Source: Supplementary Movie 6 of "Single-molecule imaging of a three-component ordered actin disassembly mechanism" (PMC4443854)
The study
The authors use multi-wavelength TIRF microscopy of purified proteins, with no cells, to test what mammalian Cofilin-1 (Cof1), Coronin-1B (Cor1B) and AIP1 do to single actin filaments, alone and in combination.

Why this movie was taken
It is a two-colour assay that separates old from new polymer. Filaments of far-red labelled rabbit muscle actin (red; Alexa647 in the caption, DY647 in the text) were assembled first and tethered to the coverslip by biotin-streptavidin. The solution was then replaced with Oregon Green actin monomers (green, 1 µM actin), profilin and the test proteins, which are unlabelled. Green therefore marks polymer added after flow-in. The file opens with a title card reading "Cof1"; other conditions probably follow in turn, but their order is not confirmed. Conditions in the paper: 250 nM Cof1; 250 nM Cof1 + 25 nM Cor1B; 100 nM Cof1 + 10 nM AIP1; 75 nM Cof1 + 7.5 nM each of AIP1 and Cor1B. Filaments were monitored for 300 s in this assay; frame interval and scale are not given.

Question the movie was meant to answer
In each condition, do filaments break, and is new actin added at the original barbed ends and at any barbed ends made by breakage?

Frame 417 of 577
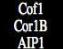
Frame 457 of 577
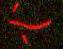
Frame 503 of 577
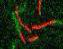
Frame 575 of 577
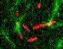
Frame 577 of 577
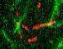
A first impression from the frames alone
Severed old polymer draws back from its pointed-end side while its other end stays put. Seen: after the cut, the U filament's left piece loses most of its far-red label by 575 as its gap-facing end retreats, while the end carrying new polymer stays in place. The left-arm remnant also shortens from its outer end. From polarity these are pointed-end sides. Known: Cofilin speeds pointed-end subunit loss, and AIP1 may increase it. Inference: the mix may combine bare severed barbed ends with net loss from pointed ends, turning a cut into disassembly even under assembly conditions. Small successive cuts with quick release would look the same.

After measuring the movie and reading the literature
One of three cut actin ends clearly shrinks
With cofilin, coronin and AIP1 present, one of three measurable slow-growing (pointed) ends of old actin filament drew back by about six pixels while the other two moved less than one, so this clip shows local loss from one piece and not a rule about pointed ends.

When cofilin, coronin and AIP1 cut a filament, does the fragment then shrink from its pointed end while free actin is abundant? In this clip, one of three measurable pointed ends does. The cause cannot be tested here: cofilin and AIP1 are unlabelled, and the file is small and compressed.

In the lower, U-shaped filament the left piece carries new green polymer on its outer end, so its gap-facing end is pointed; Fig. 5a's arrowheads agree. That end is still until about frame 520, then backs up roughly six pixels by frame 560 while the green-side boundary stays within about a pixel. The piece loses more than half its red signal, against 19% for its sister. Drift is below half a pixel and a bright neighbour dims by only 3%. The signal at the retreating end also dims by about a quarter, so partial lifting is not fully excluded.

The left arm is different. It breaks within about ten frames near 530; the tip remains as a separate fragment and the freed part appears to fold on to the bend. What the first reader saw as shortening is mainly this break.

The other two pointed ends, on the long right piece and the U's right piece, move less than one pixel. Of two new barbed ends, one retreats about three pixels and one does not. Loss here follows the piece, not the polarity.

The U piece's retreat fits a ramp better than one or two steps. Simulations reject one to three equal cuts but allow four or more. The authors' electron microscopy found products averaging 32 nm, far below a pixel. The best inference is therefore many unresolved cuts, perhaps with subunit loss. If it were subunit loss alone, the rate would be about 5-6 per second on an inferred scale and frame interval, above saturating ADF at 3.7.

Other movies help little. In Movie 8 an AIP1-capped fragment shrinks with its capped end roughly fixed, but a neighbouring piece loses length quickly and then stops. One cofilin-only piece in this movie also shortens late, so dependence on all three proteins is not shown.

The paper already says that fragments "disassembled (presumably from their pointed ends)" under assembly conditions, and a review lists possible pointed-end acceleration by AIP1 with cofilin. What is left is an unreported measurement on one clip, and one retreating barbed end that may be two small steps.

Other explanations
1. Pointed-end subunit loss accelerated by the mix: about 25%. For: ramp, fixed green-side end, Movie 8 lower fragment. Implied 5.3-6.4 subunits/s if 2.5 s/frame and 0.267-0.32 um/px, both inferred; above 3.72/s for saturating 5 uM ADF and about 1/s for cofilin, with only 75 nM Cof1 here. Against: 2 of 3 pointed ends move under 1 px; Movie 8 upper piece stops shrinking.
2. Untethered end lifting out of the TIRF field, swinging or sliding: about 15%. For: the piece turns slightly, amplitude at its end falls about a quarter, and the left arm does fold at 527-532. Against: stable green-side end and a retreat along the axis for 40 frames.
3. Bleaching, drift or compression: under 3%. Neighbours keep length, with 3% core loss (long right piece) and 19% integrated loss (U right, which also shortens slightly).
4. One to three equal drop-offs: about 2% for the U left piece; the main account for the left arm's outer end.

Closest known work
Nearest opened: PMC4443854 (the source). Same: fragments cut by the three proteins disassemble under assembly conditions, presumably from pointed ends. Differs: stated for Fig. 6, with no end positions. What is left: end-by-end positions for one Fig. 5 clip, and one retreating new barbed end.
PMC5505869 (opened): ADF alone speeds both ends, 3.72/s pointed and 16.5/s barbed.
PMC6876572 (opened): cofilin plus Srv2/CAP, 43.9/s at pointed ends.
PMC10638096 (opened, review): AIP1 with cofilin accelerates severing 'and possibly pointed end depolymerization'.
Not readable here: PMC4256095, Nadkarni & Brieher 2014, whose title reports AIP1 severing cofilin-saturated filaments and accelerating monomer loss from ends, probably closer still; PMC7504925, Tang et al. 2020, bursting.

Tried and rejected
Bleaching and drift. Green bleed, by refitting on red minus half green. One to three equal cuts for the U left piece. A general pointed-end rule: fails at 2 of 3 clean ends. The joint-fit outer end of the left arm locks on to the bend and crossing green polymer, so it was not used alone. A short vertical filament at the top retreats about 5.8 px at its lower end, best fitted by a ramp, but its polarity is unknown and it breaks near 550-556, so it is not counted. Movie 8 early fits (moving fragment, arrows drawn on the pixels) and the Cof1+Cor1B fit carry little weight. A further search for both-end loss added no closer readable paper.

